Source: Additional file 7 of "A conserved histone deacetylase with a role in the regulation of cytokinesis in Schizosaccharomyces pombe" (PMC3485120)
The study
The authors ask whether the histone deacetylase Hos2p, the fission yeast counterpart of human HDAC3, has a role in cytokinesis in Schizosaccharomyces pombe. They compare wild-type and hos2 deletion cells, with and without mild stress from the actin-depolymerising drug Latrunculin A (LatA).

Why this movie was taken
It is the wild-type, drug-treated member of a set of four movies (wild type or hos2 deletion, each in DMSO solvent or LatA). Living log-phase cells express Rlc1-GFP (green), a marker of the actomyosin ring. They are perfused with YES medium containing 0.5 µM LatA, a dose far below that needed to depolymerise actin completely, in a microfluidic chamber and imaged by spinning disk confocal microscopy with a 100x objective. Single panel. Images were taken every 30 s according to the related figure legend; that each of the 143 frames is one such step is not confirmed. No clock or scale bar is apparent in the two frames seen; scale not given.

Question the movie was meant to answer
How does the Rlc1-GFP signal behave over time (position, size, shape, continuity, brightness) in a wild-type cell exposed to low-dose LatA?

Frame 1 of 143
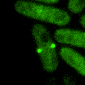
Fission yeast divides by building a ring of actin filaments and myosin II beneath the membrane at mid-cell. Rlc1, the regulatory light chain that binds the myosin II heavy chains, reports where that myosin is. In other work, cortical nodes containing myosin and the formin Cdc12 are pulled together by actin filaments into a ring, which matures and then constricts as the septum grows in behind it. LatA sequesters actin monomers, so this low dose should slow filament renewal without abolishing it, testing whether a wild-type cell can keep its ring intact and finish dividing with actin in short supply.

One cell is already in cytokinesis: its Rlc1-GFP is concentrated in two compact spots on opposite sides of the cortex near mid-cell, as expected where an optical section cuts through a ring seen edge-on. The spots lie almost a full cell width apart, so the ring has assembled but has constricted little, if at all. Its continuity around the circumference cannot be judged from this section. The neighbours hold Rlc1 mostly diffuse in the cytoplasm and are probably in interphase; the cell above has a faint medial brightening, too vague to call nodes. The dividing cell's dimmer cytoplasm may reflect myosin recruited to the ring, or simply focus.

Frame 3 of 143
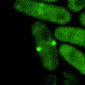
The neighbour above the dividing cell has myosin at its own division plane. Its vague medial brightening has sharpened into a faint transverse strip at mid-cell, with a small Rlc1 focus at one cortical edge, so my grouping of this cell with the interphase neighbours looks doubtful. The patches shift from frame to frame. Myosin nodes gathering into a new band would look like this, but so would the last of a ring that has nearly finished closing, and a change of focal plane could bring either into view. One section cannot tell the start of a division from its end.

The dividing cell holds its ring at the cortex, with both Rlc1 spots still compact and bright. They lie slightly farther apart than before, but the cell outline is also wider, so the section probably now passes nearer the ring's full diameter. The ring has therefore not visibly constricted or come apart over what is probably about a minute, well within the slow timescale of ring maturation known from other work.

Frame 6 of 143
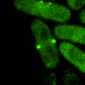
The cell above rearranges its medial myosin without showing a complete ring. The faint transverse strip first gathers into a brighter clump near one side of the cortex, then gives way to separate Rlc1 foci, and two now sit on that same side, spaced along the cell's long axis. These could be loose nodes at an early division site; in other work, nodes coalesce by repeated capture, pulling and release along short-lived actin filaments. They could equally be fragments left at the edge of a closing ring, or clusters moving through a thin optical section. The whole field is still sliding and settling over these frames, and without the DMSO control the drug cannot be held responsible.

The dividing cell's ring holds its diameter, its two cortical spots equally far apart and still compact, so the assembled ring is tolerating the treatment so far without detectable constriction.

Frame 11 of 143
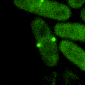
The cell above gathers its medial myosin into a tighter assembly at the division plane. The two Rlc1 foci spaced along its long axis give way to one: the focus farther from the division plane fades or is drawn in, while the other brightens and extends into a short bar running inward across the cell. The bar is strongest about two frames before now, and then its inner part dims, leaving a cortical focus with a faint tail. A nascent ring seen obliquely would look like this, and so would a small, nearly closed ring or myosin at the rim of a septum lying off centre. The later dimming could be loosening or a change of focus, and the cell is partly cut off by the field edge.

The dividing cell's ring keeps the same diameter, with both spots compact, so it is still being maintained without detectable constriction, over probably about two and a half minutes.

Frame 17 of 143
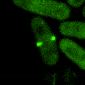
The dividing cell keeps its ring anchored at the cortex, still without clear constriction over probably another three minutes. The two Rlc1 spots stay round and nearly a full cell width apart until the current frame, when one stretches inward along the division plane while its outer end remains at the cell edge. The opposite spot stays compact, so this is not the even inward movement expected of a closing ring. The section may be catching more of the ring's arc on that side, or a myosin-bearing strand may be pulling away from the cortex, as a stressed ring might do. One frame cannot separate these.

The cell above loses its visible Rlc1 bar and focus within about three frames. The cell sits against the field edge, which could hide the cortical focus, but the bar's inner part fades too. The myosin may therefore have left the focal plane, loosened, or dispersed at the end of a closure. A stable new ring is not seen.

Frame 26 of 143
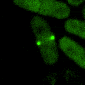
The dividing cell keeps its ring close to full diameter for probably another four and a half minutes, and may just be starting to narrow: the outer edges of its two Rlc1 spots are about one-twentieth closer by the end. Meanwhile the myosin on one side is repeatedly disturbed. The inward Rlc1 extension seen last time shortens back to a compact cortical spot, reappears for about three frames as a thin arm that ends as a small bead, then vanishes again while the spot stays at the cortex. Myosin-bearing strands may be briefly peeling from the ring and being reeled back or lost, as could happen when filament renewal is slow. A shifting optical section catching more of the ring's arc remains possible, so ring damage is not shown.

The cell above intermittently shows a faint transverse Rlc1 strip and a small cortical focus, and now a step in cytoplasmic brightness crosses it near the same place. A septum dividing two compartments would make such a step, which favours a cell finishing division over one starting a ring.

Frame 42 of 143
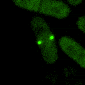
The dividing cell's ring has probably begun to constrict, slowly. Its two Rlc1 spots have drawn together by roughly a tenth, both moving inward, in small steps over what is probably eight minutes. The shift is gradual and nearly symmetrical, as expected if myosin is closing the ring while septum grows behind it, though the septum itself is not visible here. Both spots stay compact and bright, so the ring keeps its myosin. A slightly different section could explain part of so small a change.

Rlc1 also briefly spans the whole division plane: an arm grows inward from one spot, crosses to the other about three frames into the interval, and is gone one frame later. Later a short arm extends inward from the opposite spot, then vanishes. A focus shift onto the ring's arc or a transient loose strand would both fit.

In the cell above, a thin dark line now separates two compartments. This is probably a septum, so the Rlc1 bar seen there earlier was more likely the end of a ring's closure than the start of one.

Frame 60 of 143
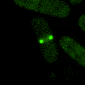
The dividing cell's ring is now clearly constricting despite the drug. Its two Rlc1 spots have drawn together by a further quarter or so over probably nine minutes, faster than in the previous interval, which supports my earlier reading that closure had begun. The spot on one side has moved inward more than the other, partly because the cell drifts slightly and perhaps because septum grows unevenly around the circumference. Enough actin evidently remains for the ring to close without visibly fragmenting.

Rlc1 between the spots strengthens gradually into a continuous bar, then disappears in a single frame at the end of the interval, leaving two compact spots slightly farther apart. Every cell in the field dims in that same frame, so the section most likely slid slowly onto the ring's near or far arc and was then refocused. The bar is therefore the ring's own curvature, and this episode gives no evidence for loose strands. In the cell above, a patch beside the septum brightens for two frames and vanishes in the same refocusing step. That neighbour's two compartments remain joined.

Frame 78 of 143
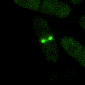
The dividing cell keeps closing its ring, whose two Rlc1 spots draw together by about another fifth over probably nine minutes and now lie roughly half their original distance apart. Most of the shortening comes in the first half of the interval, followed by little change and then a small further step. The side that moved farther in the previous interval again moves farther, although the cell outline now barely shifts, so closure is probably off centre. The spots stay bright and compact, lengthening slightly along the division plane, so myosin remains in the ring as it shrinks. Actin turnover is probably slowed but still sufficient, with septum growth likely helping to drive closure.

Rlc1 again bridges the spots most strongly when they are close, then dims as they hold or separate slightly. This supports a changing section through the ring's arc over loose strands, and part of the uneven pace may share that cause. The cell above keeps its septum, its compartments still joined. The neighbour beside the dividing cell shows a bright cortical Rlc1 patch for about two frames where the field cuts it off, too brief to call a division site.

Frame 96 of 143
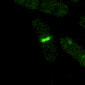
The dividing cell is in the later part of ring closure and its ring stays coherent in low-dose LatA. The two Rlc1 spots now appear about a third closer than at the last note, not much more than a third of their original distance, and have almost merged into one short bar across the division plane. Over probably nine minutes, closure is slow and uneven at first, with the spots drawing together and apart, and the clearest shortening comes in about the last three frames. The bridge between the spots strengthens steadily in the second half. A small ring would show this once its near and far arcs fall within the section, but the same bridge formed earlier as the section slid off the ring's widest part and was undone by refocusing. The present shortening may therefore be partly focus, and the true diameter is probably larger. Myosin appears retained, while the cytoplasm dims in neighbours too, probably by bleaching.

In the neighbour beside it, an Rlc1 focus near the cell end brightens only in the last two frames, with a fainter one toward the field edge, where a patch had flashed earlier. They may be cortical clusters; they do not form a ring.

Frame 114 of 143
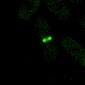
The dividing cell probably keeps closing its ring over these nine minutes, although drifting focus hides the progress. Rlc1 first fuses into one short bar, shortest about a third of the way through, and stays fused for several minutes. In a single frame, about six frames before now, it resolves into two compact spots with a dimmer bridge, and most other cells in the field dim or change at that moment, which marks another refocusing. The fused bar was therefore a cut through a narrower part of the ring, and my earlier figure of about a third overstated closure. Now that the section is wide again, the spots lie about two-fifths of their original distance apart, against about half when they were last well separated some 14 minutes ago. The ring remains bright and coherent and closes slowly, with no need to suppose a pause.

The neighbour above completes daughter separation abruptly: between two consecutive frames, soon after the interval starts, one compartment swings through about 35 degrees, and the gap then widens over the next few minutes. This confirms that the dividing line was a septum. In other work, glucanases digest the primary septum and turgor drives the daughters apart, and so sudden a swing suggests that a last wall link gave way under load. This cell completed its division under the drug, though its ring probably closed before or early in the recording.

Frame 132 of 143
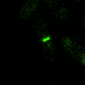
The dividing cell's ring has probably continued closing, although a shifting section could still account for part of this. Its two Rlc1 spots keep nearly the same separation for the first half of the interval. They then draw together by roughly a quarter over about three to six minutes and blend into one short bar, which holds through the last few frames. A similar fused bar sprang back into two spots at the last refocusing, so this shortening is not yet secure evidence of net progress. Myosin stays concentrated in one coherent structure, and the ring has neither fragmented nor disassembled after probably more than an hour in LatA. Slow actin renewal may be limiting its final closure, but septum growth could set the pace too. A small Rlc1 focus also appears briefly at the cortex of one future daughter, away from the ring.

The neighbour beside it gathers a diffuse Rlc1 patch near its end and a brighter one where the field cuts it off, while its middle dims. The end patch had faded at the last refocusing and returns as the dividing cell's ring fuses again, so its visibility depends partly on the focal plane. The brighter patch could be myosin collecting at that cell's own division site, but neither patch forms a resolvable ring.

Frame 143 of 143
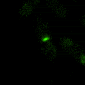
The dividing cell's ring is probably in its last stage of closure, still assembled when the recording ends after probably about 71 minutes. Over the final five and a half minutes or so the fused Rlc1 bar shortens by about a quarter. It blends into a single central peak, briefly resolves into two lobes again, and ends as one tapered spot. The shortening has not reversed, which fits slow net closure, but no refocusing occurs here to check it.

The ring also dims, losing roughly half its visible Rlc1, mostly in the first half of this interval. Myosin may be starting to leave the ring, as it does late in constriction in other work, but a section sliding off the ring would dim and shorten it together. Complete closure, ring disassembly and daughter separation are not seen. This wild-type ring thus stayed coherent while constricting. In the partner wild-type movie without drug, a ring shrinks to a round spot and vanishes within 43 frames, so this one looks markedly slower, as reported for wild-type cells in low-dose LatA (PMC5068959).

The neighbour's brighter patch persists at the field edge without resolving into a ring.

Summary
Fission yeast divides with a cortical ring of actin and myosin II, which constricts as septum grows in behind it. Rlc1-GFP reports the myosin. LatA sequesters actin monomers, so this dose should slow filament renewal. Assuming 30 s per frame, the dividing cell starts with an assembled ring, cut by the section into two cortical spots, and holds it near full diameter for about 10 min. Constriction probably begins between 10 and 15 min and is clear by 30 min. The spots reach about half their original separation by 39–43 min and about two-fifths by 54–57 min, then fuse into one tapered spot by 71 min. The section slides slowly off the ring's widest part and is abruptly refocused at about 29.5 and 54 min, when the spots spring apart as the rest of the field dims. The near-fusion at 48–53 min is therefore mostly focus, and closure probably continues beneath it. Myosin stays in one coherent structure throughout, although final closure and ring disassembly are not recorded. The cell above shows a septum by about 14 min, and its daughters swing apart abruptly at about 48 min.

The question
The movie answers this partly. In this wild-type cell the Rlc1 ring stays at the division plane, shrinks and shows no lasting break or dispersal. Frames 1 and 11 show separate cortical spots at full diameter, frame 42 a slight approach, frame 60 about two-thirds of the original spacing, frame 109 about two-fifths, and frame 143 one dimmer, tapered spot. The ring stays bright while the cytoplasm dims until about 66 min, then loses roughly half its signal. Bleaching, focus and display saturation prevent any measure of its myosin content. A single section cannot prove continuity around the circumference, and brief inward arms (frames 17–29) remain ambiguous. Compared at refocused frames, closure takes about three times as many frames as over the same range of ring lengths in the partner wild-type DMSO movie. This assumes equal frame interval and magnification and rests on one ring each. Other work agrees that wild-type cells in low-dose LatA complete cytokinesis more slowly than normal (PMC5068959). In the partner hos2 deletion movie with LatA, the Rlc1 bar instead splits and ends as two separate cortical clumps.

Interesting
1. The ring closes slowly without a clear stall: once focus is allowed for, spacing keeps falling from 30 to 57 min, though little is gained between 54 and 61 min. Scarce actin may slow the ring itself, or stress signalling may slow septum synthesis; in other work a checkpoint keeps cells competent for cytokinesis and repairs the ring (PMC5068959). Confidence in slow closure is moderate, in its cause low. Z-stacks of many rings, with a septum-synthase marker such as Bgs1 and a DMSO control, would test this.

2. The cell above shows an Rlc1 focus and short bar (frame 11) close to where its septum appears within minutes. These are probably remnants of a ring finishing closure, or myosin left at the septum edge. Its daughters later swing about 35 degrees apart within one frame step (frames 97–98), as if a last wall link broke under turgor. Confidence is moderate. Imaging the whole cell with a septum stain and a membrane marker would decide.

3. The neighbour beside the dividing cell shows Rlc1 patches: a brief one at the field edge at about 32 min (frames 65–66), one near the cell end from about 47 min (frame 95), and a lasting one at the edge from about 60 min (frame 143). The end patch fades at the 54 min refocusing and later returns, so its timing is partly optical. The lasting patch could be a new division site, a drug-induced myosin cluster or accumulation in a compartment. Confidence is low. A wider field with a spindle-pole marker and a node marker such as Mid1 would distinguish these.

